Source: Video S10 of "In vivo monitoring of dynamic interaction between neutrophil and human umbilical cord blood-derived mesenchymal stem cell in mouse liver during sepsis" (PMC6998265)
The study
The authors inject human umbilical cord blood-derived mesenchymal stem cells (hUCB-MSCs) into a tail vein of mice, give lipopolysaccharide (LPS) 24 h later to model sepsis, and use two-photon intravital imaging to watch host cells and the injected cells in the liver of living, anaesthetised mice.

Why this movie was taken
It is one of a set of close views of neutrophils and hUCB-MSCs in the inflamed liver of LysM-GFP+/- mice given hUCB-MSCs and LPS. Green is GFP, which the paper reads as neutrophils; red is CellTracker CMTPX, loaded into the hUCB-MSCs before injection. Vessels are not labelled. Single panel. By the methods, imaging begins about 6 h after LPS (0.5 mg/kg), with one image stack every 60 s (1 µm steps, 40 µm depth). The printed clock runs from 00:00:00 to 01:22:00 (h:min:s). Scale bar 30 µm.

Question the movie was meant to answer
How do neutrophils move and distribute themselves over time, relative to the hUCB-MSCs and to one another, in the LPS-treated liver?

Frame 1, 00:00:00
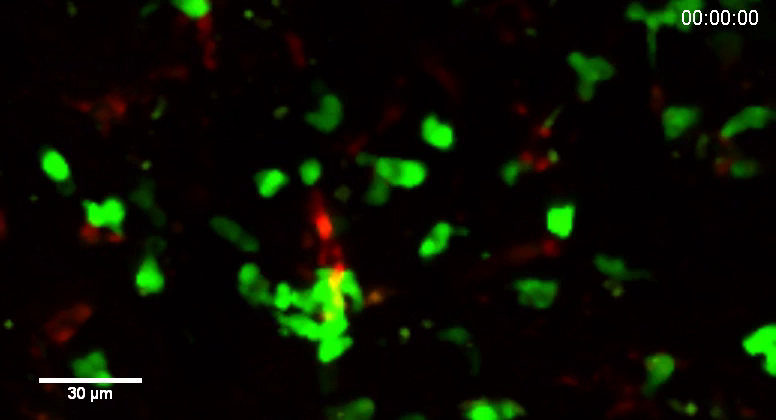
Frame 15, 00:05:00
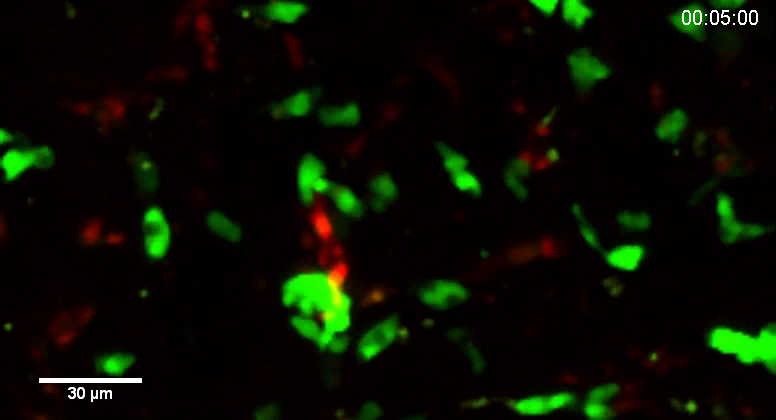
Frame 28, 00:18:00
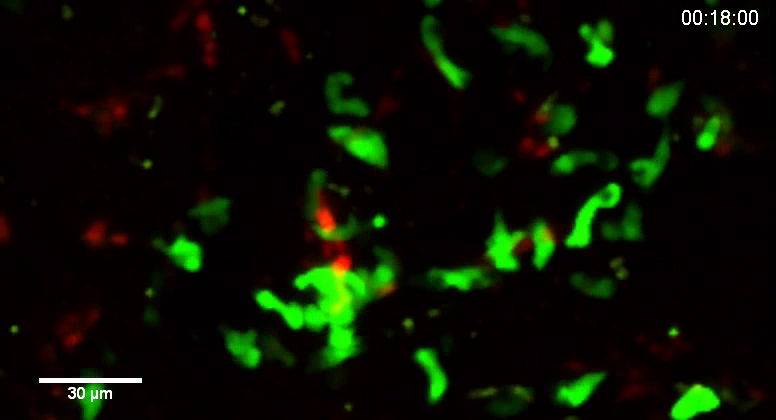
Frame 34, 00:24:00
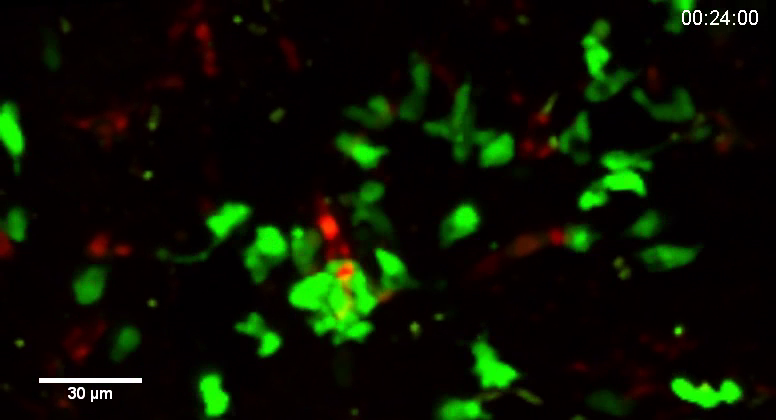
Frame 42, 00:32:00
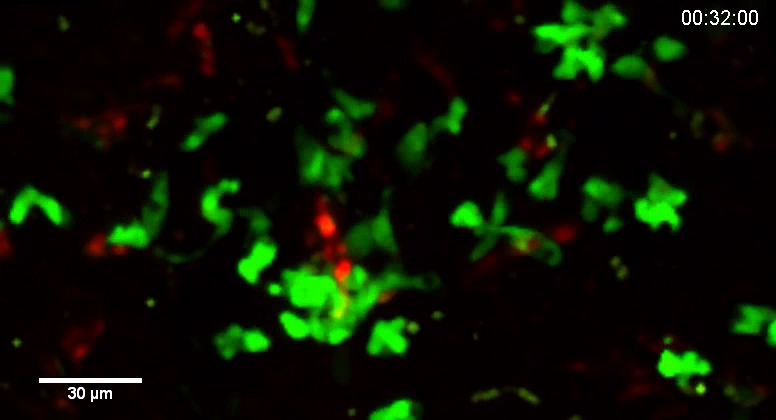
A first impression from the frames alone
The aggregate stays at one MSC end for the whole movie despite rapid exchange, while the MSC shaft beside it stays mostly bare. Seen: cells join and leave on a scale of minutes, yet a core about 20-30 µm across keeps its place from 0 to 82 min, even after the labelled MSC end pulls back. Other gatherings disperse, including those at the second CMTPX body. Cells slide along the main MSC's flank without accumulating there. Inference: the anchor is a place or object (a plugged sinusoid, a Kupffer cell, a damaged MSC tip, a vessel junction) rather than the MSC surface as a whole. Established: clustered neutrophils can relay recruitment with LTB4. One polarised site holding cells while labelled surface a few µm away does not is unexplained by simple MSC chemoattraction.

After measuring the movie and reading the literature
Neutrophil cluster outlasts retreat of one stem-cell end
In one inflamed mouse liver movie, a dense knot of neutrophils sits on one end of a single injected human stem cell and stays there for about half an hour after that end draws back; what holds it there is not known.

Limits first: this is one end of one MSC in one movie. Vessels, macrophages and cell death are unlabelled, and the swarm exists at frame 1, so neither its anchor nor its cause can be tested.

The first reader saw an aggregate that keeps its place at one MSC end beside a bare shaft. The persistence is real. After removing held frames and drift, one 10-µm disc stays mostly green in all 83 time points; the next best site does so in 16 %. Of 14 labelled bodies, one carries a lasting swarm, one small spot lies beside it, and 12 carry none, though most are fragment-sized. The 3D view shows contact at one time point.

Two details need correcting. The swarm at first enwraps about the lower third of the labelled cell, not just its tip. The shaft is not avoided: its cover is the median of random boxes.

The MSC end does pull back. The tail dims to half by 25 min; the lower body withdraws about 7 µm, fastest at 38-48 min, leaving a bead. The swarm's centre then stays within about 1-2 µm until 78 min, although its cover round the bead thins from 73 min. A later jump towards the MSC coincides with a break in the movie at 1:18-1:19 and is not counted.

This supports the reader's view that the anchor is local rather than the MSC surface as a whole. My preferred candidate, about 45 %, is a damaged MSC segment and its remains, perhaps with a self-sustaining swarm core. A sinusoid junction (25 %) or another unseen anchor (20 %) stays open; neutrophil paths do converge here. Against engulfment, cluster cells carry no bulk label: red/green at most 0.111, against 1.01 in a label-carrying neutrophil in S9.

No comparable one-ended swarm appears in 0 of 4 other time-lapse movies opened; S5 and S6 show only partial likenesses, and LPS-only S2 is a weak control.

The paper calls this swarming, and Fig. 4f outlines the one-ended cluster, but the passages and Figs 3, 4 and S2 that I read do not analyse it. Swarming on some infused hMSCs and hMSC fragmentation were shown in marrow (PMC3625565). What is left is that the swarm outlasts the withdrawal of the end it covered: a new case of a known kind, n = 1.

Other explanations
1. Vascular geometry, about 25 %: a junction or plugged sinusoid holds cells. For: time-averaged green traces several vessel-like paths meeting here; the cluster does not follow the withdrawing end before the 1:18 discontinuity. Against: the same kind of traffic elsewhere leaves no comparable core (16 % at best). Untested, vessels unlabelled.

2. Another fixed anchor, about 20 %: Kupffer cell, NET, platelets, or a dead-neutrophil core unrelated to the MSC. For: persistence in place. Against: nothing specific; none is visible in these channels.

3. The MSC retracts by itself and the swarm's site is maintained by neutrophil-to-neutrophil signals, about 7 %. For: bead-and-tether form resembles a retraction fibre. Against: nothing decisive.

4. Coincidence or projection, about 3 %. Against: 3D contact at one time point; only site of its rank. For: n = 1.

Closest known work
Nearest: PMC3625565 (opened by passages), infused hMSCs in LysM-GFP mouse marrow with LPS. Same: swarming round some hMSCs but not others, flux in and out, some hMSCs intact, one fragmenting over 40 min with uptake. Differs: marrow; the passages read describe no swarm confined to one end or left in place as an end withdraws. That detail, in one cell, is all that is left as new.

PMC8298094 (opened by passages): zebrafish wound swarms, persistent ones about 2.2 h around a pioneer neutrophil. Same: long-lived local core. Differs: no MSC.

PMC7527534 (opened by passages): liver imaging review; neutrophils swarm to burn/necrotic foci. No MSC.

PMC9576560 and PMC12256248 (not opened; abstract openings): swarming on fungal targets too big to engulf.

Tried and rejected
Withdrawn from my first version: the claim that the swarm shifts about 7 µm towards the MSC late. Most of that step falls after the frame 97-98 discontinuity; before it, the centroid is stable after withdrawal. The shift had been my argument against a fixed anchor, so the rivals were raised. The bead tracker is unreliable before about 20 min (it picks the tether), so bead-relative values are used only after that. Phase correlation and running-template registration were not used. Active exclusion from the shaft: rejected. Bulk label transfer: not found, with one hand-picked positive cell in S9 as control; small transfers could be missed. The 7-µm persistence test saturates on slow single cells in S2.

